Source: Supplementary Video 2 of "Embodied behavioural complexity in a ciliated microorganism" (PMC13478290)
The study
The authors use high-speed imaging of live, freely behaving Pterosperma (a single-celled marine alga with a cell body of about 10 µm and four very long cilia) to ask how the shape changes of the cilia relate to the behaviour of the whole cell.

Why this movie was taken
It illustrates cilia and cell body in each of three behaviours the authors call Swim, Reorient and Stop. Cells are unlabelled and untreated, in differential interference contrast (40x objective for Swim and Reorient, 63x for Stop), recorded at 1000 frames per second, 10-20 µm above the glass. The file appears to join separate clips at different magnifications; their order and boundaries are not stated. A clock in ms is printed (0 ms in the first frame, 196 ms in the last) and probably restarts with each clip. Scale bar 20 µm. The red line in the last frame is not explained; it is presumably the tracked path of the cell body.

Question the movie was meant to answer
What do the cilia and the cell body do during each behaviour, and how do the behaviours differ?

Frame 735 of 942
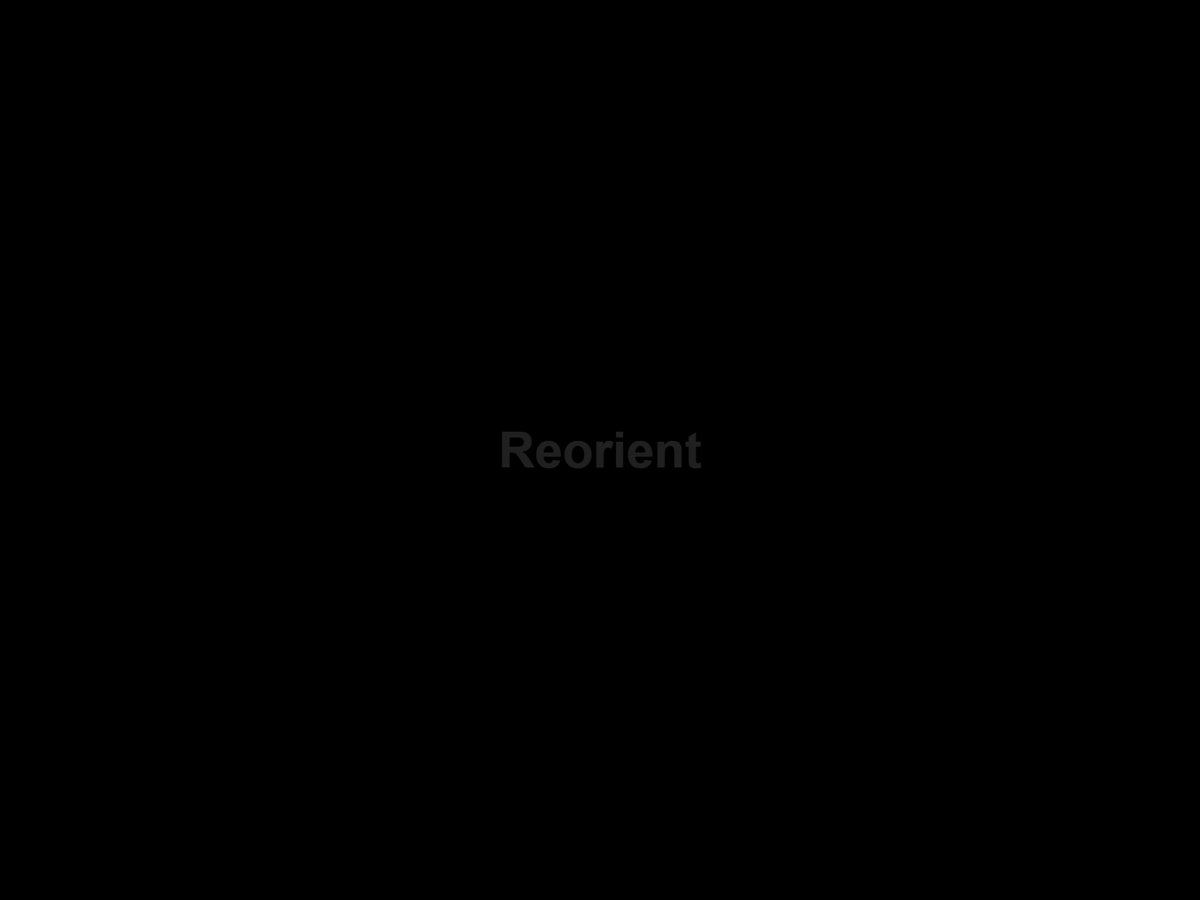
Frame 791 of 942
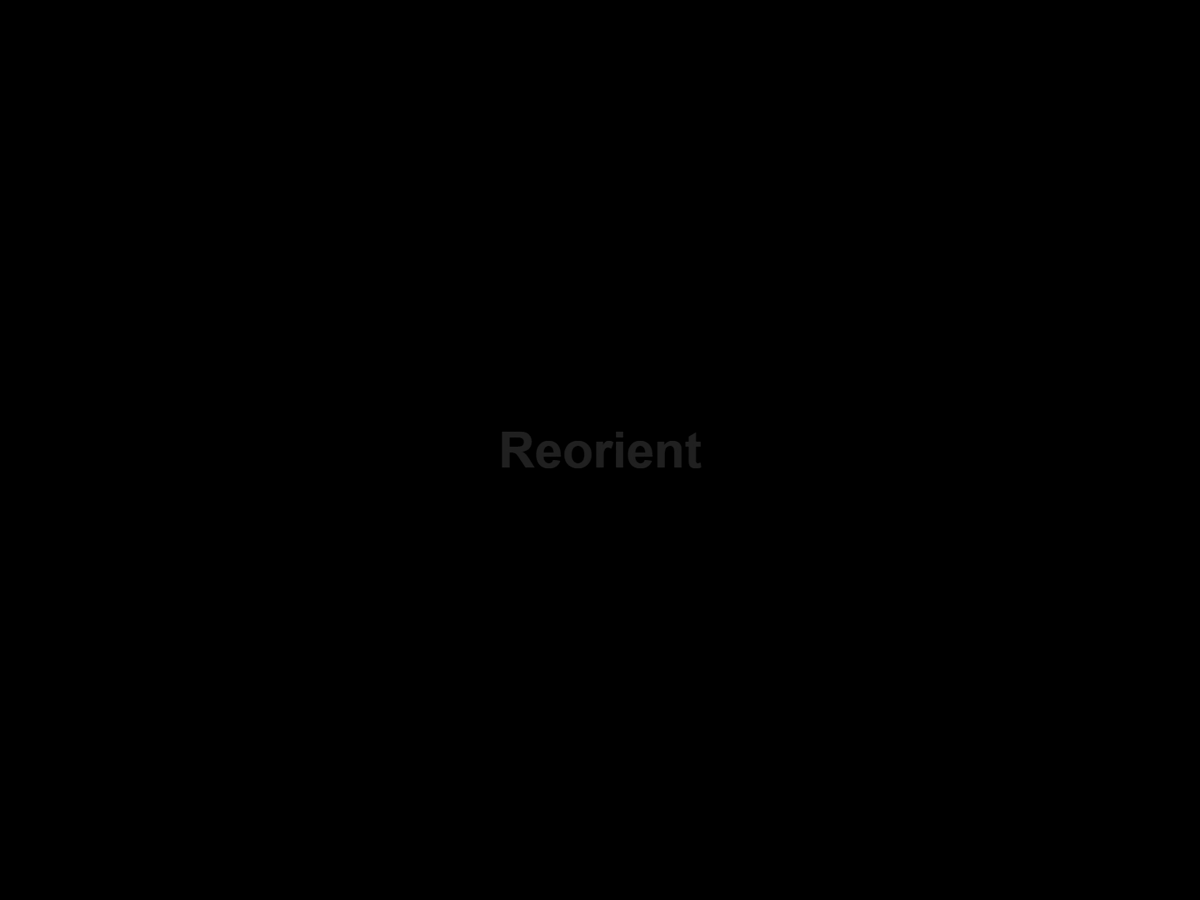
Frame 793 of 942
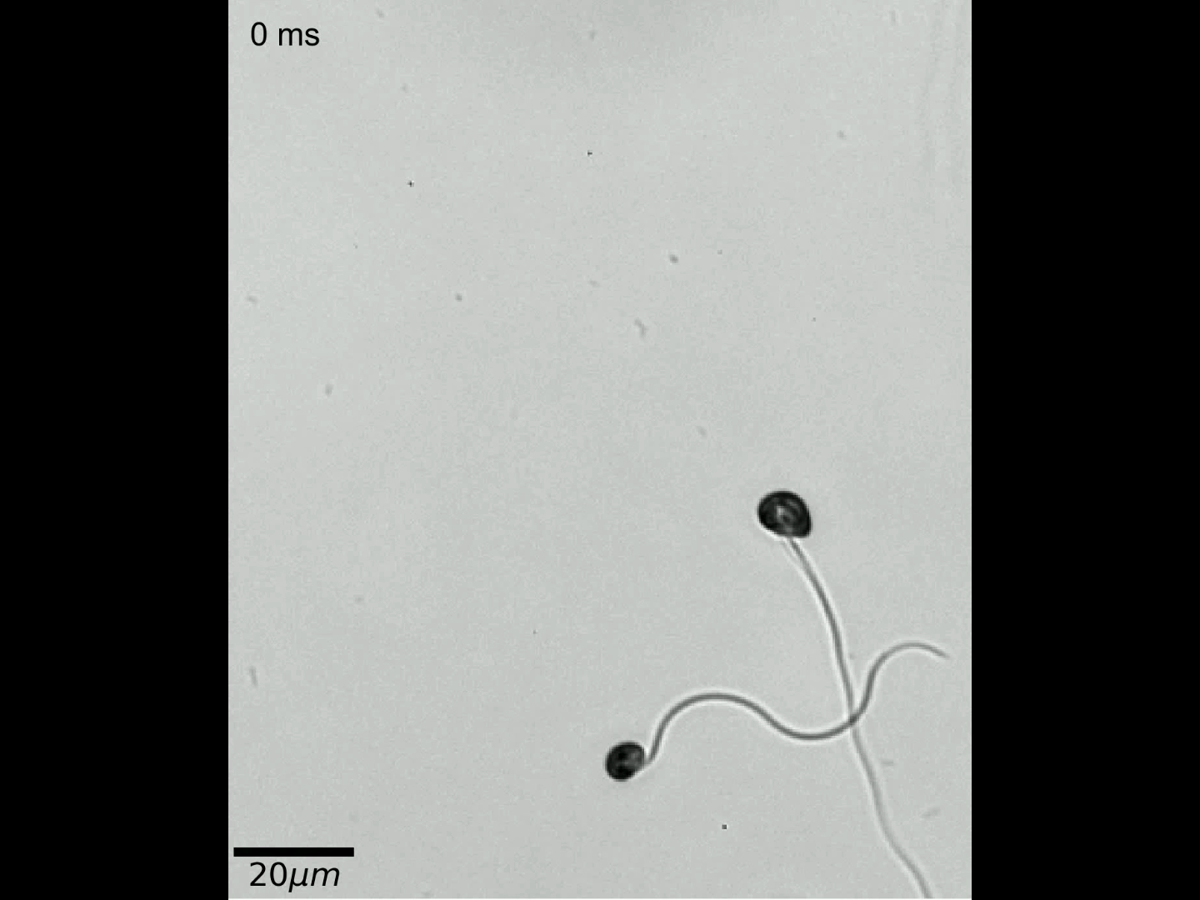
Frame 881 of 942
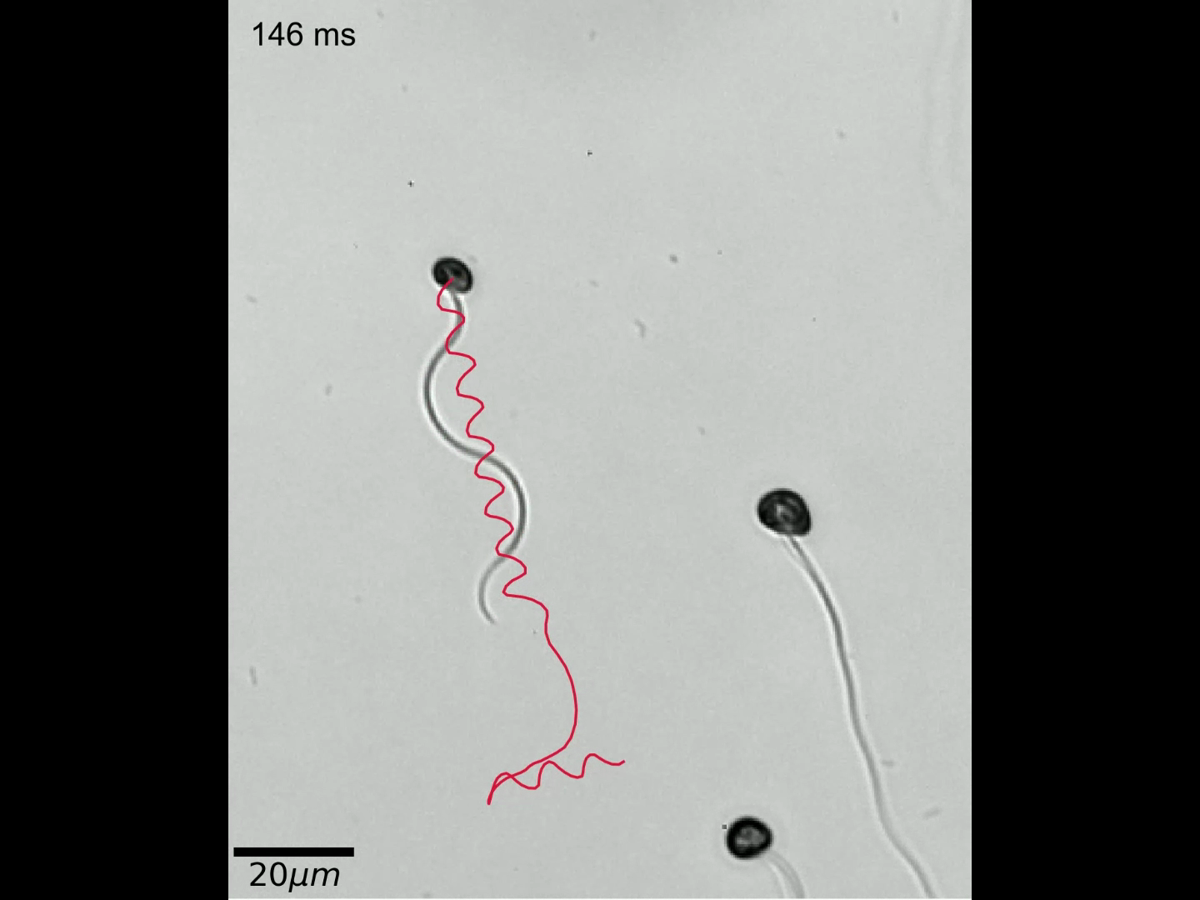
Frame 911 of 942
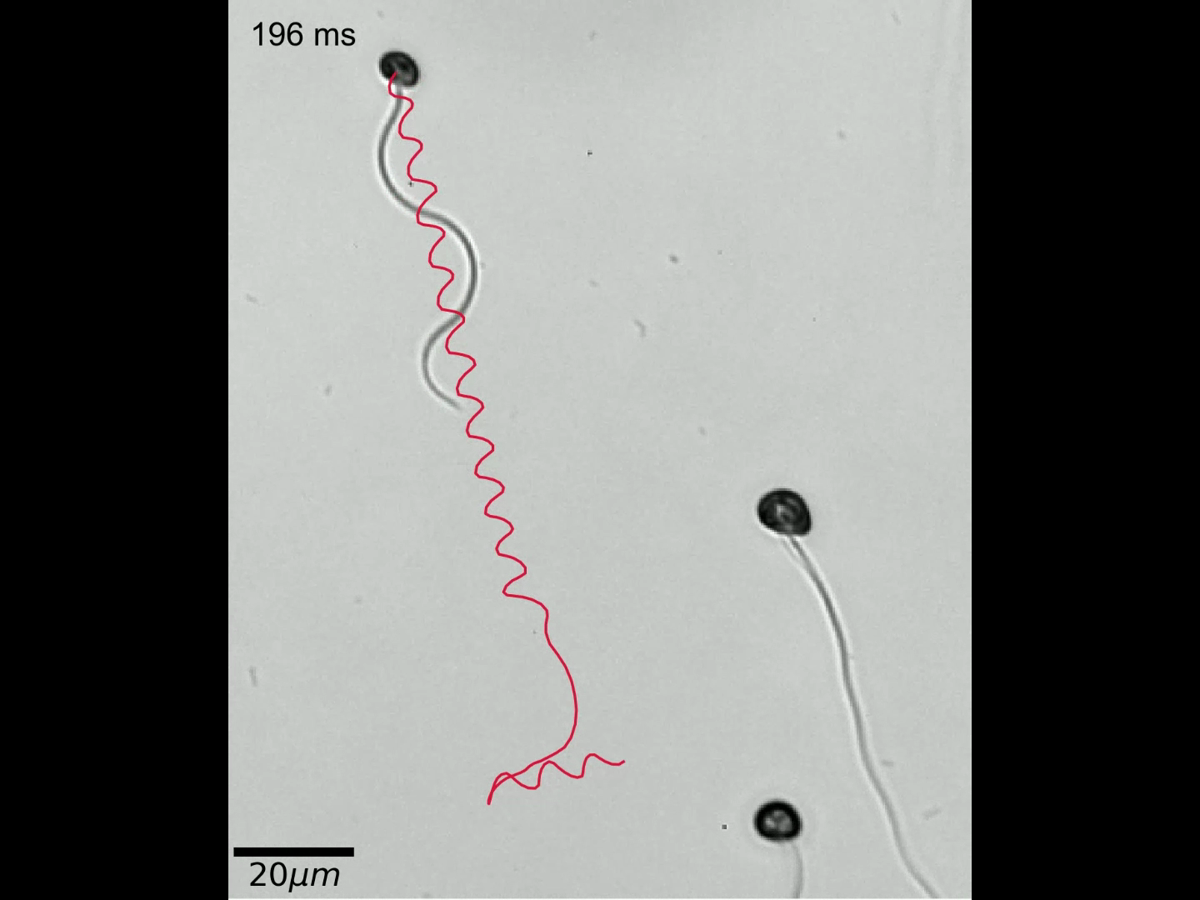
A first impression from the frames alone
The turn is one oversized bend running down the strand while a normal beat restarts behind it. The notes place the fold at the base by 40 ms, mid-strand near 60 ms and on the outer strand by 73 ms. In the 63 ms frame the outer strand still holds a hairpin, with its tip pointing back beside the strand, while the part near the body already carries ordinary alternating bends and the body moves on its new course. Two bending regimes therefore seem to share the strand at once. Inference: reorientation may be a brief basal command, lasting one or a few beats, that launches a one-sided bend which then travels outward, and not a switch of the whole axoneme into a turning state. From the note timings the fold travels at roughly 1.6-2 mm/s, against more than 3 mm/s for the ordinary waves in the same cell. This could mean that a large bend is slowed by drag or by different dynein activity.

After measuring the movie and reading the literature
One held base bend turns the swimming alga
In 3 of 3 turns we traced, the alga held one oversized bend at the base of its cilia bundle and then let it run towards the tip while beating restarted behind it, a sequence the source paper largely describes and plots already.

Pterosperma swims with four long cilia bundled into one strand that sends bends from base to tip. The first reader saw, in the Reorient clip, a fold moving outward while beating restarted behind it, and inferred a brief basal command. That command, and the cause of any slowing, cannot be tested here: the movies record shape only.

The shape sequence is real. In 3 of 3 reorientations traced (Videos 2, 4 and 3), the base held one bend direction, the bend grew to 3.8-4.4 rad, travelled outward, and smaller alternating bends appeared behind it while it was still on the strand. In Video 2 the base held one sign for about 20 ms, against 3-7 ms otherwise, and peak curvature then moved from 8 to 55 um between 53 and 70 ms. Two swimming controls showed no bend above 2.14 rad.

Several measurements went against the first reading. Just before release, one-sided curvature covered 82%, 68% and up to 100% of the strand in the three events, so its own refuting criterion was met outright in 1 of 3. The curvature was graded, strongest near the base, and the separation from ordinary bends became clean only after release. The hold in Video 3 was about 35-40 ms, longer than a beat or two. The restarted beat was at first weaker than ordinary.

The fold did start slowly in 3 of 3, at about 1.8-2.5 um/ms against 4.3 or more for ordinary bends. It stayed below the ordinary range throughout only in Video 2 (1.8 to 3.4, ordinary minimum 3.5); in Video 4 the last step reached it. The quoted 1.6-2 mm/s mixes holding with travelling. The first return bend weakened in 3 of 3, though two of these are sampled only every 5 ms.

The source paper already says that a large bend develops at the base, halts and rotates the cell, then propagates down the cilium. Its Fig. 2e kymograph shows the band and the stripes behind it, and Fig. 2h the averaged shapes. Figs 1, 3 and 4 and Supplementary Fig. 5 add trajectories, wavelets and durations. Beyond the source, the nearest paper I opened is on squid sperm, which hold a cane-shaped basal bend for about 40 ms and then release it.

What is left as new is small: the length of the hold, the slow start of the fold and the weakened return bend, in three events. I judge the finding real, repeated, and in its main part already in the source paper.

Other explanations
1. Whole-strand switch to a turning state. FOR: one sign over 68-100% of the strand just before release. AGAINST: curvature is graded, the peak moves 50 um along the strand, and alternation is back at the base while the fold is still on the strand, in 3 of 3. About 0.1; a brief near-global bias followed by travel is not excluded.

2. Passive geometry: the body swings round a nearly static strand and the fold is old shape. FOR: the distal strand becomes shallow and moves little during the hold. AGAINST: after release fold curvature stays near 0.18-0.21 per um while its position moves. May contribute to the hold, not the travel.

3. Tracing, overlay or projection artefact. AGAINST: visible by eye; three events at different scales agree; traced length is steady in Videos 2 and 4. FOR: in Video 3 traced length varies 402-510 px as the tip fades, and out-of-plane motion was not measured. About 0.03.

4. Cause of the slower fold: drag, altered dynein activity, or a bend still growing. All untested.

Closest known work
NEAREST OVERALL: PMC13478290 (source, opened). Same: basal bend, its propagation, the body turn, and a kymograph of it. Left as new: only numbers for the hold, the fold speed and the weakened return bend.

NEAREST OTHER PAPER: PMC5636881 (opened in passages), squid sperm. A bent-cane bend near the neck is held 39.5 +/- 3.1 ms with beating arrested while the head rotates; then asymmetric waves drive the cell along the new axis; triggered by calcium uncaging. Same: hold, turn, release. Differs: single sperm flagellum, repeated cycles per turn, overshoot phase, known trigger.

PMC10061002 (opened in passages), Ciona sperm: initial bends form at the base and propagate tipward; inhibiting calaxin impairs the reverse bend. A possible mechanism only.

PMC7616082 (search opening only): run-stop-shock motility of an octoflagellate alga. PMC7595685 (search opening only): asymmetric base-to-tip beat rotates Leishmania.

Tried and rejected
- First tracing script gave no output; rewritten.
- Dropped: traces of frames 793-799 of Reorient and the first 8 decoded Swim frames, where the trace left the strand.
- Rejected: 1.6-2 mm/s as a propagation speed (it includes the hold), and the absence of any strand-wide one-sided bias (it occurs before release).
- My earlier wording that the fold is 40% slower and that the next bends run at normal speed was narrowed: in Video 4 the fold reaches the ordinary range by mid-strand, and the next same-direction edge moves at 3.4-3.6 um/ms, the low end of ordinary.
- Video 3 speeds are approximate: 5 ms sampling, tip fading, edges linked by hand.
- The Video 4 control stopped at 85 frames on a time limit. Other Video 3 and 4 clips were only viewed, so further folds there were not counted.
- Literature searches gave no closer match than squid sperm.

